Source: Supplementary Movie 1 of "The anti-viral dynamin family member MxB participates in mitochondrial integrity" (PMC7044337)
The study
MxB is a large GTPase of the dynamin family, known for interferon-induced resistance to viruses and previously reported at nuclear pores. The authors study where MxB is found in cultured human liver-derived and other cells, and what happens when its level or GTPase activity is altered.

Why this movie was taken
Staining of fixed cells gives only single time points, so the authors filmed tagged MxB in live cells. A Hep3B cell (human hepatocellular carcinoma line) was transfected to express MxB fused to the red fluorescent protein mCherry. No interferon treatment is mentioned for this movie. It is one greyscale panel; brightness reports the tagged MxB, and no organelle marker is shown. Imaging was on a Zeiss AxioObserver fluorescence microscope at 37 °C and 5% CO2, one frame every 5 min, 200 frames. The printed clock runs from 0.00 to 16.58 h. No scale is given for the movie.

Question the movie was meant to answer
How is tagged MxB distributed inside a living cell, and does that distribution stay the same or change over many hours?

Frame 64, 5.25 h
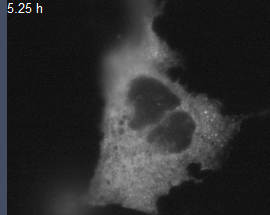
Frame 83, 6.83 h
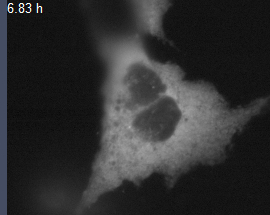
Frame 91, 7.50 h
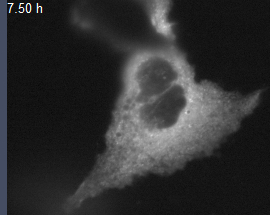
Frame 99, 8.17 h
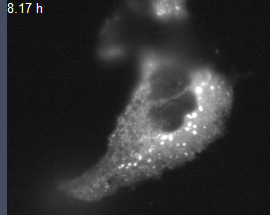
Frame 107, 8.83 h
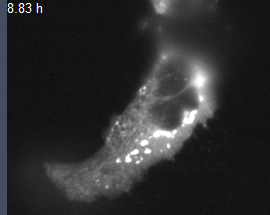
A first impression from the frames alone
MxB assembles at about the same time in the main cell and in the nearly separate upper piece. Seen in frames: at 5.17-5.25 h puncta dot both the lateral margin and the base of the extension. A gap then opens by 6.58 h, and by 7.08 h the upper piece looks like a body of its own touching the cell at a tip. At 8.00-8.50 h it fills with bright puncta while the main cell grows its bodies. Inference: if the upper piece is a neighbouring transfected cell or a detached fragment, a trigger confined to one cytoplasm cannot explain the shared timing. A common cue such as medium, pH, temperature, osmolarity, light dose or a secreted signal becomes a candidate. If a hidden bridge remains, a soluble signal could have spread through it. The notes mention these puncta but do not draw out this test of where the trigger comes from.

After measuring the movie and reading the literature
Probably one cell's arm, not a synchronised neighbour
In one event in one cell, MxB spots appear in the cell and in its upper piece within about 15 minutes, but the piece was never shown to be separate, and the one neighbouring pair that can be tested behaves differently, so a dish-wide signal is not supported.

The reader proposed that MxB gathers at the same time in the main cell and in a nearly separate upper piece, making a shared outside cue a candidate. This rests on one piece beside one cell. The tests it needs are proof of separation, and timing in other transfected cells. The first cannot be done without a membrane marker; the second was possible in one pair and came out against a shared cue.

The coincidence holds for one of two episodes. At frames 90-93 both bodies become spotty within 10-15 minutes, though the upper piece gives only a handful of spots. The earlier episode is insecure: spot counts in the upper base do not follow the margin, and its end coincides with a focus change.

Separation is not established. The piece begins as a broad lobe in line with the cell, and the gap opens as a notch with an out-of-focus link left of it. I first read the bright saddle at frames 86-92 as a bridge. A distance-matched control does not allow this: the gap is 2-3 pixels and blur explains most of the signal. A gap at frames 83-85 followed by renewed contact could even mean two bodies touching. Later, at frames 94-97, faint signal fills a gap of 20-31 pixels well above the halo, which favours a link out of focus. One cell with its own arm remains most likely, at about 65%.

Movie 3 holds the only scorable neighbours. Their mean red signal is equal when spots begin. The right cell has 13 spots at frame 13 and 24-36 for frames 19-61; the left has none through frame 55 and one at 61. Twelve of twelve planted spots were detected. The left cell later exceeds the right's starting level and stays diffuse. So in this pair the shared medium and light were not sufficient. A cue acting on primed cells remains possible, and the cause is untested. Movie 2 cannot be scored.

The paper reports the cycle in this very cell, and Fig. 2a even includes the upper piece without comment; Fig. 2c largely crops out the diffuse neighbour. For the relative MxA, tonicity and temperature effects on condensates are published; they make such cues plausible but are not evidence here.

Verdict: timing partly confirmed, inference not supported. What remains is the published cycle in a cell and, probably, its own arm. The Movie 3 pair's later merging and dissolution is a lead only, with measurements on both sides.

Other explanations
Neighbour or sister cell, coincident timing or joined by a narrow bridge: about 20%. For: in-focus gap and re-contact, overlap-like edges, off-field top that could hide another nucleus. Against: long continuity, similar brightness.
Separate cell driven by a dish-wide cue (medium, pH, temperature, osmolarity, light): about 7%. For: matching onset of one episode; MxA condensates respond to tonicity within minutes and the cycle is temperature-sensitive. Against: the Movie 3 pair shares medium and light and differs for about 4 h at equal mean level. Not excluded: a cue acting on primed cells; Movie 3 is a different recording.
Focus or thickness artefact: about 8% for the second episode (puncta then coalesce and persist for over 2 h); substantial for the end of the first.
Expression threshold: main mean rises 75 to 87 between episodes, but dissolution happens at a mean of about 90-100, so level alone is not sufficient.

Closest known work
PMC7044337 (opened): reports the diffuse-punctate-diffuse cycle in this same cell. Left over: the upper piece and the discordant Movie 3 pair, neither discussed in the passages read.
PMC9655878 (opened, passages): MxA condensates disassemble in 1-3 min under hypotonicity and reassemble, including in hepatoma cells. Same: reversible Mx-family bodies. Differs: MxA, imposed stimulus, minutes.
PMC12248889 (opened, passages): GFP-MxA cycle depends on temperature and WNK-SPAK/OSR1. Same differences.
PMC11011872 (not opened, abstract): saliva-like hypotonicity and MxA condensates.
No paper on MxB timing between neighbouring cells found; the search covers open papers only.

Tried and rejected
Saddle brightness as proof of a cytoplasmic bridge: rejected for frames 86-91 after the matched blur control. Upper-region spot fraction over the whole movie: edge noise dominates late. Laplacian focus proxy: responds to puncta as well as focus. Movie 2 as a synchrony test: no measurable red neighbours. Comparing clock times across movies: clocks differ. Other transfected cells in the main movie: only edge fragments and debris, nothing scorable.

